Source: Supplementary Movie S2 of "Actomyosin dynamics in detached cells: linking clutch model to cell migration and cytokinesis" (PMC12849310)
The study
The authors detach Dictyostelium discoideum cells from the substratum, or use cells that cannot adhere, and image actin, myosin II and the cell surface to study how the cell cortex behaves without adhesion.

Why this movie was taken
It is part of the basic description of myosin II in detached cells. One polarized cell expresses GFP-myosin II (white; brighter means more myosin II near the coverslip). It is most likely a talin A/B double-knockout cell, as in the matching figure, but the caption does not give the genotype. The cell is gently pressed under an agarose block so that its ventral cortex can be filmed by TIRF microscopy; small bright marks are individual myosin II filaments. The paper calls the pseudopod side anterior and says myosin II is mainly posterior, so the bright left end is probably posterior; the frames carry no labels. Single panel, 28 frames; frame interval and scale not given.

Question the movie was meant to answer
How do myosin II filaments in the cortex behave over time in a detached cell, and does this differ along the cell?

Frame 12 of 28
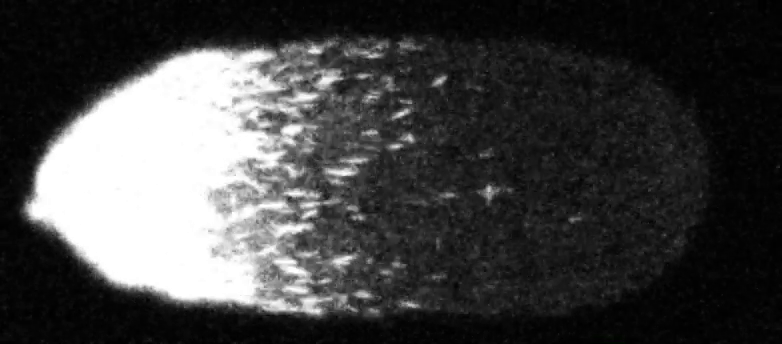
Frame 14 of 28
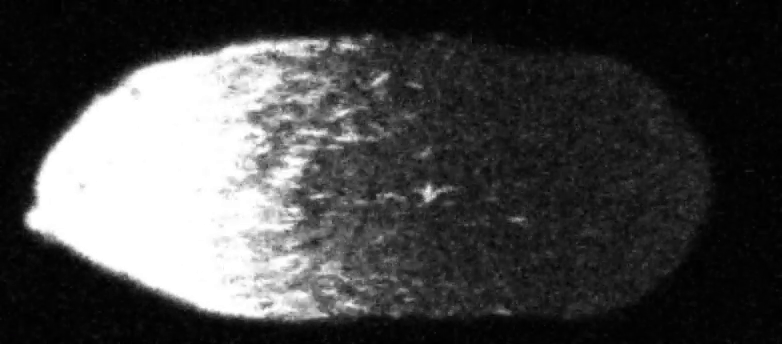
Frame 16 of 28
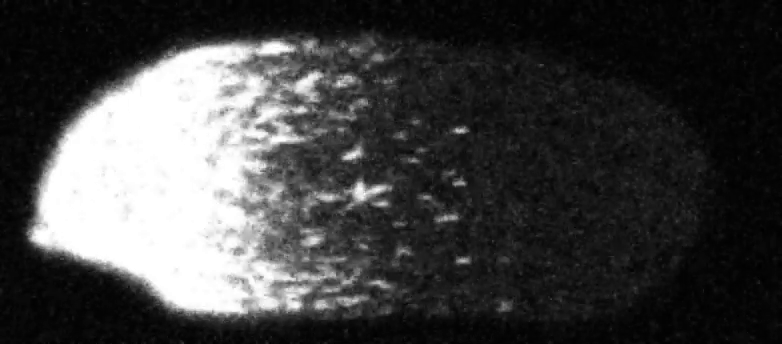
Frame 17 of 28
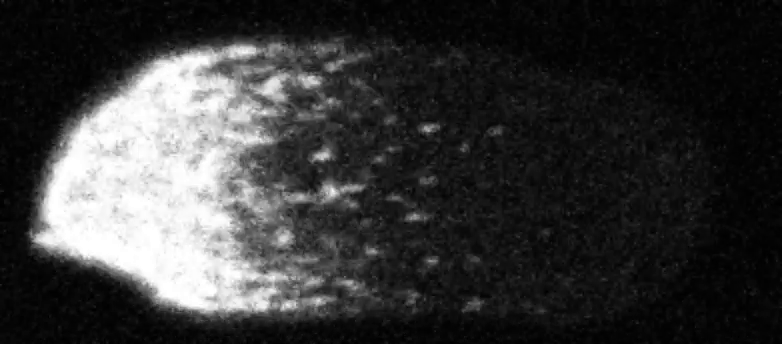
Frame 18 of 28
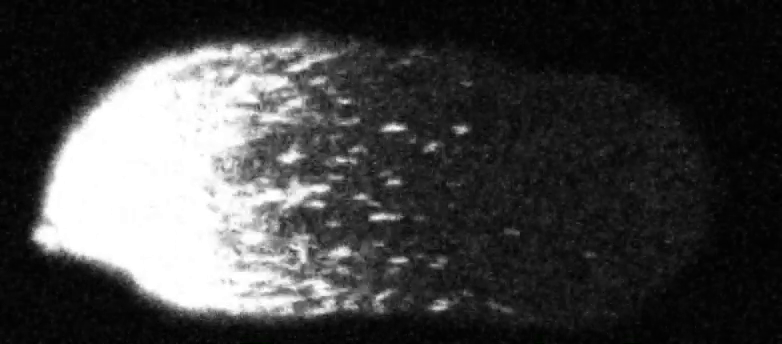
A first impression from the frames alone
The ventral cortex moves as a nearly unstretched sheet from very far forward while both cell ends stay in place. Seen: filaments from about the anterior fifth to mid-cell move equally, about a twentieth of the cell length per frame, and keep their spacing (for example the deep speck of frames 21-28 and the trio of frames 18-25). Flank filaments keep the same pace. Total transport exceeds one cell length while the ends barely move in the view. Inference: a contractile rear pulling on a uniformly renewed, extending cortex might produce a speed gradient ahead of the contraction. Its absence suggests that new cortex is supplied in a narrow anterior zone and removed in the posterior. Actin is not imaged. If the view was re-centred on a moving cell, the forward cortex could instead be stationary on the glass; the brief pause of some specks does not settle this.

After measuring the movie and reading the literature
Cell's front cortex slides back without stretching
In one cell that cannot grip the glass, the cortex between about a quarter and just over half of the way back slides rearward at one speed and then slows toward the tail, a pattern the source paper already plots for 11 cells.

A Dictyostelium cell without adhesion stays in place under agarose while its cortex streams backward. The first reader said that the forward cortex moves as a nearly unstretched sheet while both ends hold still. In this one cell that is right, with two limits. Very near the front there are too few specks: in a search with no assumed direction, 7 of 11 steps at x 530-580 fitted the flow, 3 were near zero, and only 1 of 3 fitted further forward. And the uniform zone ends before the dense rear sheet. 

The outline hardly moves: rear end at x = 11-22, front at 699-718. Patches step 31-33 px per frame, 4.6% of cell length, from x = 310 to 530. Forward and mid-cell speeds agree within 3 px in 27 of 27 intervals, and the rear is slower in 27 of 27. Artificial stretches of 2% and 4% per frame were readily recovered by the same method; the real plateau shows -0.3% (95% -1.0 to +0.3), and flanks match the centre. Spacing between tracked pairs is noisier and leans toward 1-2% shortening per frame. From about 55% of the length the cortex slows, to 17.5 px at x = 190, so the rear is being compressed. 

Actin in one other cell shows the same profile, and surface bumps on this same cell move alike. The latrunculin movie was too noisy for my own negative control. A mark in the bright-field movie drifts only a few pixels, which makes a re-centred view unlikely, but camera dust could mimic it; the authors state that flows were measured before migration began. 

The paper already reports this. Fig. 1B is the kymograph of this movie. Fig. 2C, from 11 cells, plots myosin speed as flat from 10 to 50% of the length and slowing behind, and the text uses this against a posterior pull. The abstract's 'gradually decreased' hides the plateau. 

The cause is not tested by this movie. The paper's drug experiments favour front-driven flow with removal at the rear. But a flat profile cannot tell pushing from pulling a stiff sheet, and does not show that supply is confined to a narrow front zone: Lifeact recovers in about 0.7-1.5 s at front, middle and rear, against roughly 6 s between frames. The nearest other case opened, zebrafish stable-bleb cells, has a rearward-decaying flow attributed to contractility. The finding is real, and already in the source paper.

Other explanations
1. Re-centred view of a moving cell with forward cortex still on the glass: about 5%. Against: a dark mark in S3 (same cell) shifts only from -3 to between +1 and +4 px over 28 frames while the flow adds up to 864 px. Limits: the mark is faint in several frames, could be camera dust or sit on the cell, and corner matching in S3 was noisy. The paper says flows were analysed before migration, and its migrating cell looks different.
2. Rear myosin pulling a stiff sheet: about 12% as main driver. The flat profile allows it; blebbistatin argues against.
3. Tracking bias: about 2%. Synthetic stretch and the rear slowdown are both detected; prior-free spots agree behind x=530.
4. Membrane flow: under 3%. Surface beads and bleached cAR1 stripes stay put.

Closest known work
PMC12849310 (source, opened): same movie, same flat-then-falling profile, same front-supply and rear-removal reading. Nothing left as new except a strain bound for one cell. 
PMC4328143 (opened, passages): zebrafish stable-bleb cells, non-motile on non-adhesive PEG under agarose, have retrograde flow that decays toward the rear; there fitted by an exponential and attributed to contractility. 
PMC9473612 (opened, passages): Drosophila germ cells with global retrograde cortical flow dependent on RhoA. 
PMC4598863 (abstract only): ForA and the rear cortex of confined Dictyostelium.

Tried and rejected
Re-centring (mark and corners in S3): unlikely, not fully excluded. Tracker bias (synthetic strain; prior-free spots). Flank-centre shear: none. Pausing specks: a new speck, though 3 of 11 prior-free steps at x 530-580 were near zero. Latrunculin movie S4 as a negative control: too noisy to decide. Absolute speed not computed: panels 1A-C show no bar. First patch run gave no output, replaced by a check.

